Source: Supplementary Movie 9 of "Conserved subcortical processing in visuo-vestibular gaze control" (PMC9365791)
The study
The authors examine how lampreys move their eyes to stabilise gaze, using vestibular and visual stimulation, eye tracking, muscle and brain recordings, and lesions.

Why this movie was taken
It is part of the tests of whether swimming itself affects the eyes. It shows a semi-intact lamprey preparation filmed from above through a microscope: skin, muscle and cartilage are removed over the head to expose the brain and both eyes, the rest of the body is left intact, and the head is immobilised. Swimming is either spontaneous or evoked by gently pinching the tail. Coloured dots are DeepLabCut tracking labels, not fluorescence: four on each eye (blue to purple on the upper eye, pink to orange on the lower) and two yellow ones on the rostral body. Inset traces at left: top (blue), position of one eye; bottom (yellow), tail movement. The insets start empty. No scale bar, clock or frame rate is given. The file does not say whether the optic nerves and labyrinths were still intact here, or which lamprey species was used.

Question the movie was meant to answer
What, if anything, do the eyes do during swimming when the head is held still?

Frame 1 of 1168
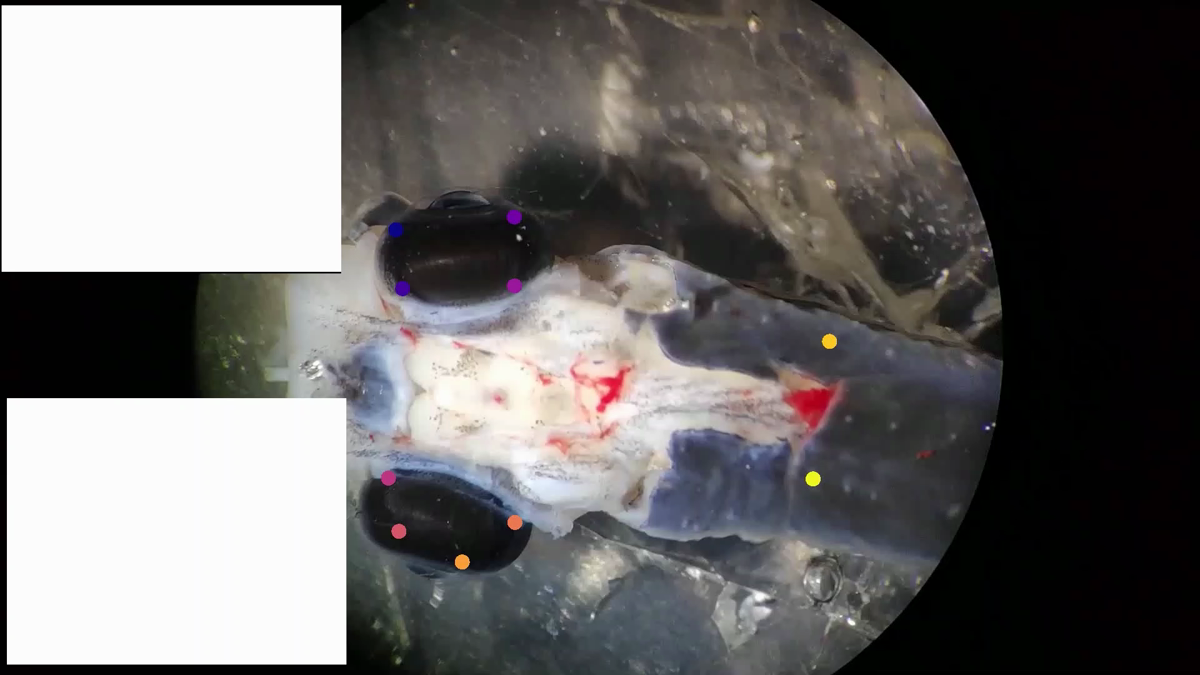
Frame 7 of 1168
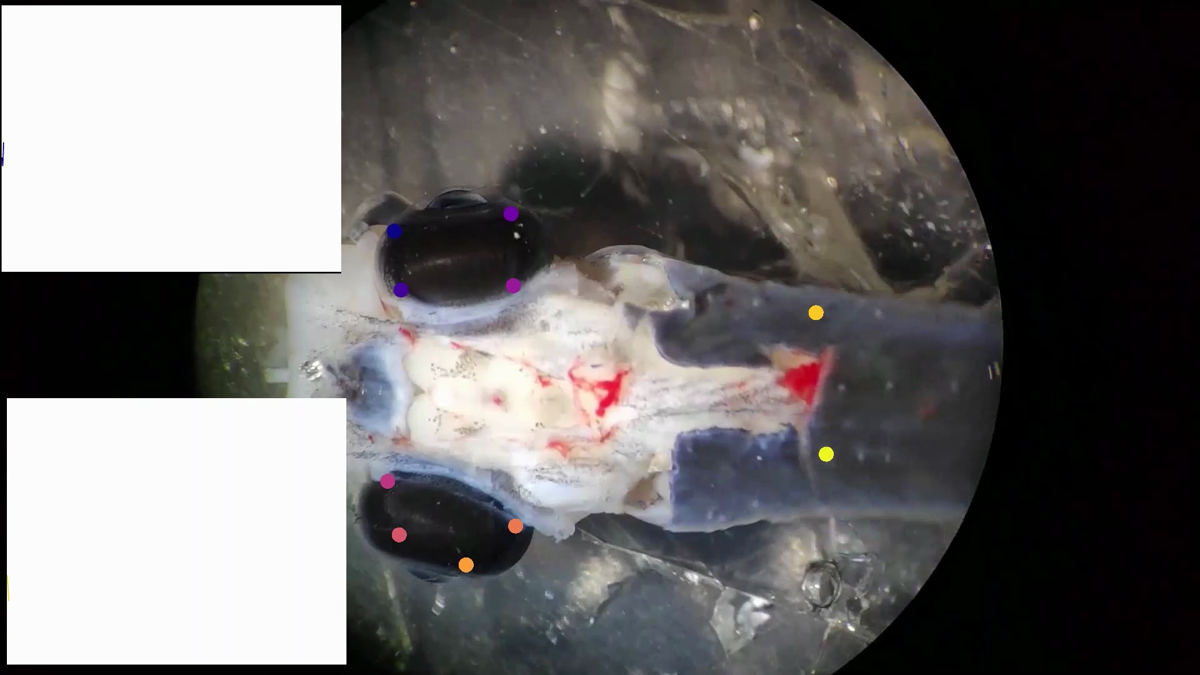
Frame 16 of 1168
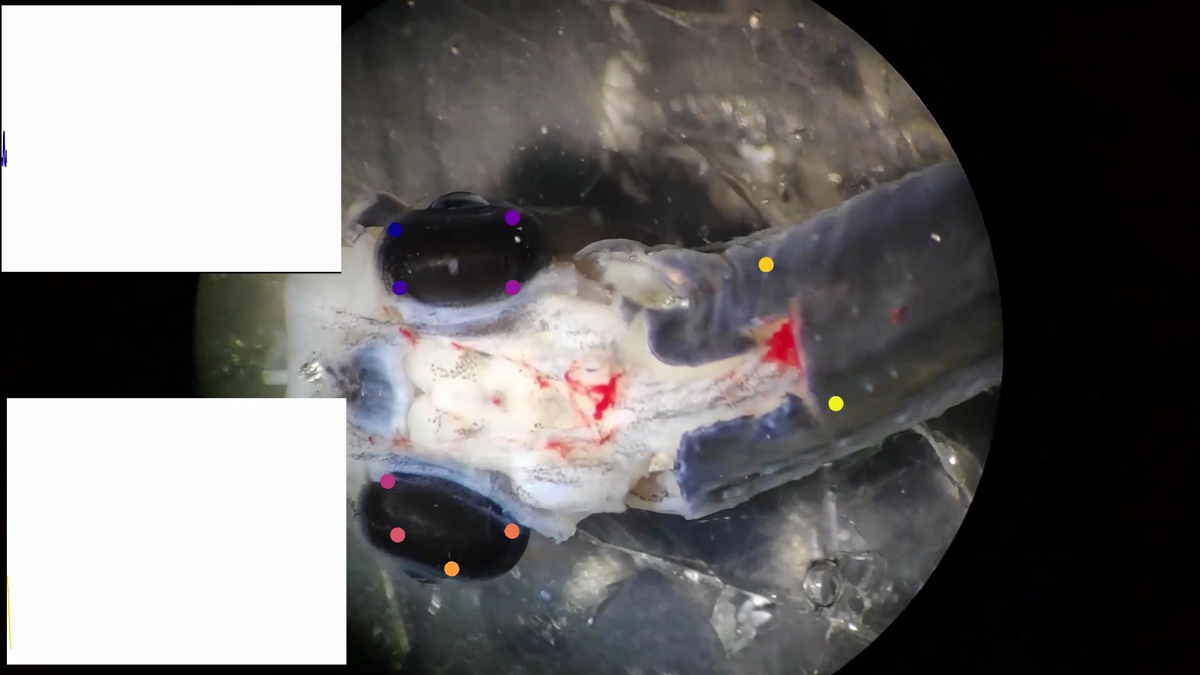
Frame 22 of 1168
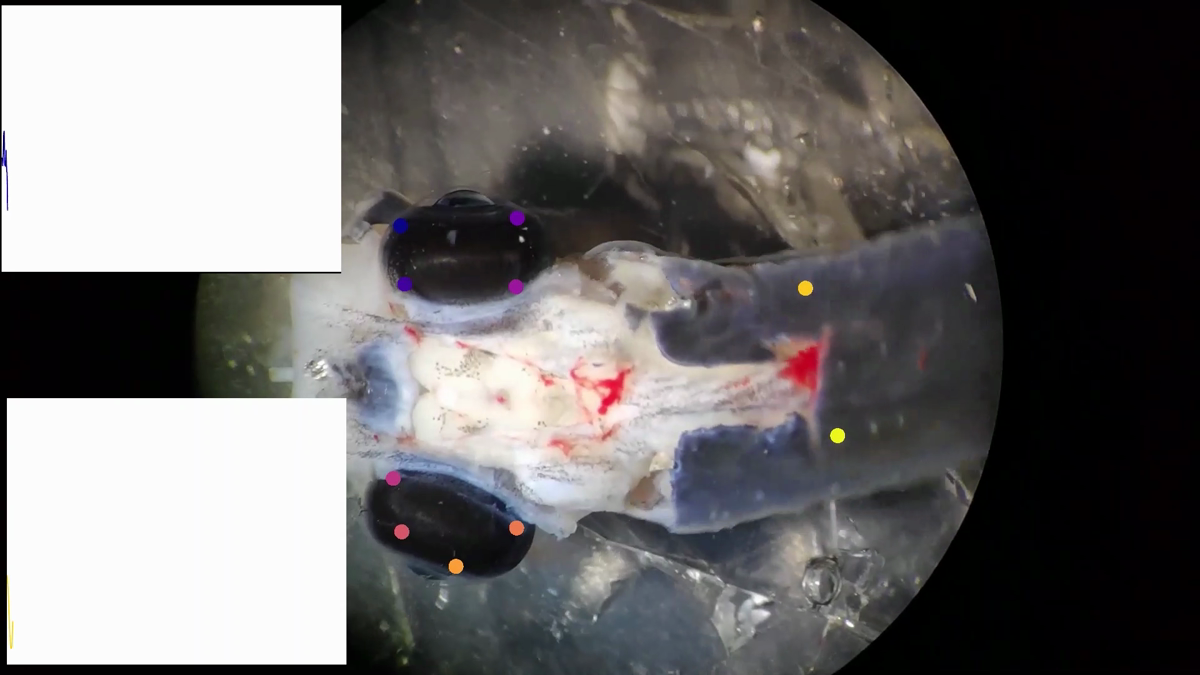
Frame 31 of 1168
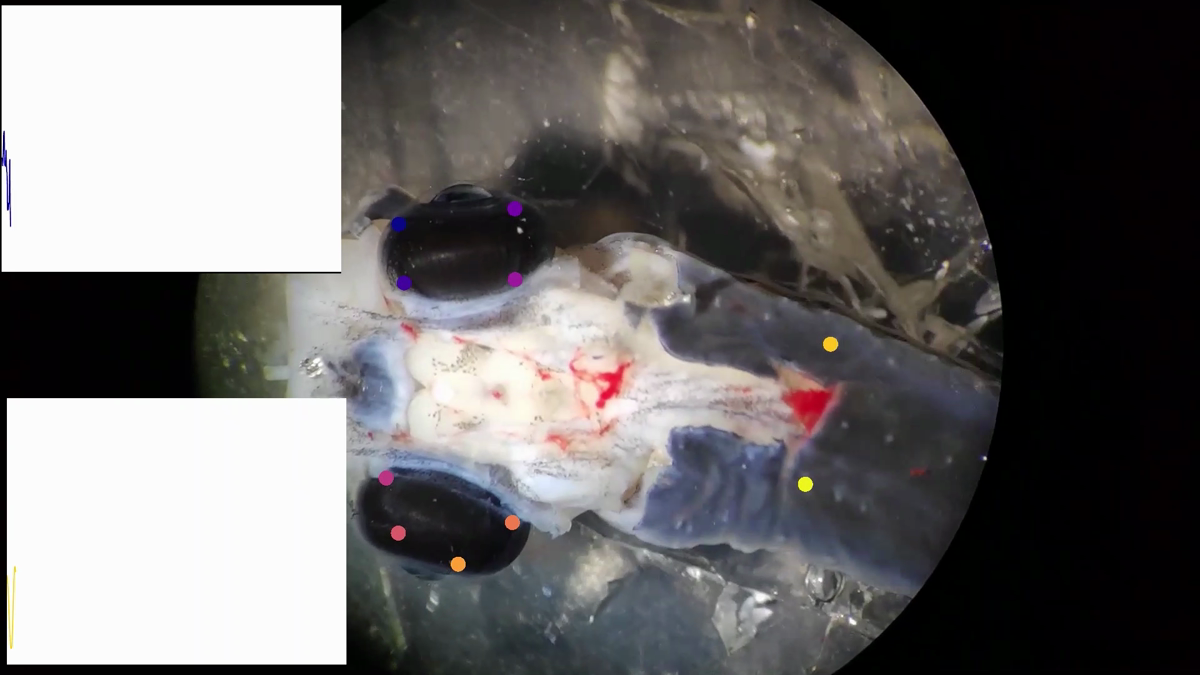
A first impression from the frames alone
Eye delay lengthens with the swim cycle, so phase is kept and not time. Notes from tracked labels: both eyes lag the rostral trunk by about a quarter cycle throughout. The cycle lengthens from about 28 to about 42 frames, and the delay grows from about seven to about ten frames. The kymograph independently shows the cycle widening. A fixed conduction or synaptic latency would keep the delay constant, and a simple viscoelastic drag should change phase as tempo changes. In lampreys, the head-to-tail delay along the cord scales with cycle length. The eye command may therefore be taken from a particular point in the travelling locomotor wave or from a phase-locked hindbrain rhythm (inference). Stretch feedback from farther back along the body could give the same scaling.

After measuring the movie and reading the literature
Lamprey eye lag grows as swimming slows
In one swimming episode of one head-fixed lamprey, both eyes turned about a quarter of a swim cycle after the front of the body, and on average the delay grew as the swimming slowed; what sets this timing, nerves or mechanics, was not tested.

The tests that would decide the cause, muscle block, eye-nerve recording and imposed tempo, cannot be made from this film. The evidence is one episode in one animal, the only one of six in which the authors saw eye movements coordinated with swimming.

With the head clamped, both eyes rotate together at the swim rhythm. The rotation is real: in head-stabilised, phase-averaged pixels the globes turn a quarter cycle after the trunk, while brain and orbital rim barely rotate then. A separate, in-phase tug moves the eyes with the surrounding tissue.

The lag stays within 30 degrees of a quarter cycle in 29-31 of 30-31 cycles for every measure. As the cycle lengthens from about 29 to 40 frames, mean delay grows from about 7-8.5 to 9.7-10.9 frames in the upper eye and from 6.8-7.7 to 8.8-10.0 in the lower. A synthetic fixed delay shows no growth.

Cycle by cycle the support is uneven. Constant phase predicts left-out cycles better than constant delay in 19-24 of 30-31 for the upper eye, but only 15-16 for the lower, no better than chance. Because tempo falls with time, I included time in the regression: 8 of 12 pairs keep a period effect, none of the four using trunk midpoint. Phase also drifts slightly. The delay grows; strict phase-keeping is not established.

The mechanism is open. Simulated drag and velocity-driven motion also give delays that scale with period. Eye swing that hardly depends on tempo argues mildly against both, though one lower-eye measure fits drag. Fixed conduction from a crossed spinal command can reproduce the data too, since bending is not the command.

The source paper reports the coupling but I found no analysis of lag against tempo. Its figures complicate matters. In Fig. 9c,d the right eye looks nearly antiphase to the tail, even after lesion, and the reported correlation of -0.553 is absent here, where it is near zero. The lesion result therefore cannot be taken to cover this quarter-cycle movement. The fictive-swimming negative in Supplementary Fig. 6 was made at bursts several seconds apart, so it does not settle the question either.

The nearest paper opened finds the opposite rule in larval Xenopus nerves: constant latency, shifting phase. What remains new is a single kinematic measurement in one lamprey, worth repeating with nerve recordings in an animal that shows the coupling.

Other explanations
1. Passive or fluid mechanics (about 0.25). FOR: trunk bending deforms the posterior head and pulls the eyes in phase. Synthetic low-pass drag gives slopes 0.20-0.22 and velocity drive 0.16, like the eyes. The trace is predicted across halves nearly as well by trunk velocity as by constant phase (upper eye 0.84/0.82 vs 0.82/0.81). The posterior lower-eye patch gave gain exponent 0.84+/-0.35, as drag predicts. AGAINST: adjacent tissue has almost no quadrature rotation; drag predicts gain exponent +0.8 to +1.3 and velocity drive -0.8, while eyes give -0.33+/-0.29, 0.39+/-0.29 and 0.09+/-0.28. Not excluded.
2. Fixed short delay from a crossed rostral command, with bending lagging the command by a fixed fraction (about 0.2). FOR: simulated with 0.25-0.3 cycle and 2 frames it gives slope 0.23-0.28; measured intercepts are small and positive, 0.7-2.4 frames. AGAINST: lamprey activation-to-bend lag is quoted as 0.10 cycle at 24% of body length, which would predict a steeper slope; trunk angle in a fixed head is not the same quantity.
3. Stretch feedback from trunk or neck (about 0.1). FOR: would be swim-locked and survive the lesions made. AGAINST: nothing here; untested.
4. Delay changing with elapsed time rather than tempo (about 0.05; within-episode fatigue or drift). FOR: 0 of 4 trunk-midpoint pairs hold after time is included. AGAINST: 8 of 8 pairs with the other two references hold.
5. Label, camera or head-motion artefact (under 0.05). FOR: the blue inset is essentially raw vertical position of one label (r=0.93) and shares image motion (r=0.73 brain, 0.61 background). AGAINST: label-free head-frame tracking agrees.

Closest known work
NEAREST: PMC6216112 (opened), larval Xenopus, head-fixed and in vitro. Same: conjugate eye movement locked to undulatory swimming, timing tested against swim frequency. Differs: rostral ventral root to lateral rectus latency is constant (37.11+/-2.74 ms) while phase shifts; nerve recordings in several preparations. It states, citing Wallen and Williams 1984, that lamprey intersegmental delay varies with frequency. LEFT AS NEW: only a kinematic measurement of eye-trunk delay against period in one lamprey.
PMC2518218 (opened): lamprey-based model; intersegmental lags roughly constant in phase, bending lags activation; no eyes.
PMC9780284 (opened): review citing the source paper as lamprey evidence; no lamprey timing in passages read.
PMC9135768 (opened): Xenopus development, swim-locked eye phase across stages.
PMC9365791: source paper (opened).
PMC10640995: lamprey gaze development, not opened (listed).

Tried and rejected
Whole-globe rigid registration gave 0.25-0.46 deg against 1.3-2.0 deg from labels; local flow gave 0.6-1.0 deg and end-point tracking about 1.5 deg, so amplitude is uncertain although phase agrees. The lower-eye front-edge patch saturated and was dropped, so the lower eye has only a one-patch label-free check. The per-cycle eye-to-eye lag wrapped at 0/360 and was replaced. Detrended slopes of a synthetic velocity drive were 0.10+/-0.03 against 0.23-0.31 for the other scaling models, so the detrended test is model-dependent (synthetic rows). Rejected as causes: duplicate frames, background rotation (0.02-0.08 deg), head rotation (0.11 deg SD). First attempts failed on memory and file access. Frame rate near 60 per second is inferred from Fig. 9c. My first version said the lesion data supported the same movement and that Fig. 9c simply showed the lag; the enlarged figure does not bear that out.

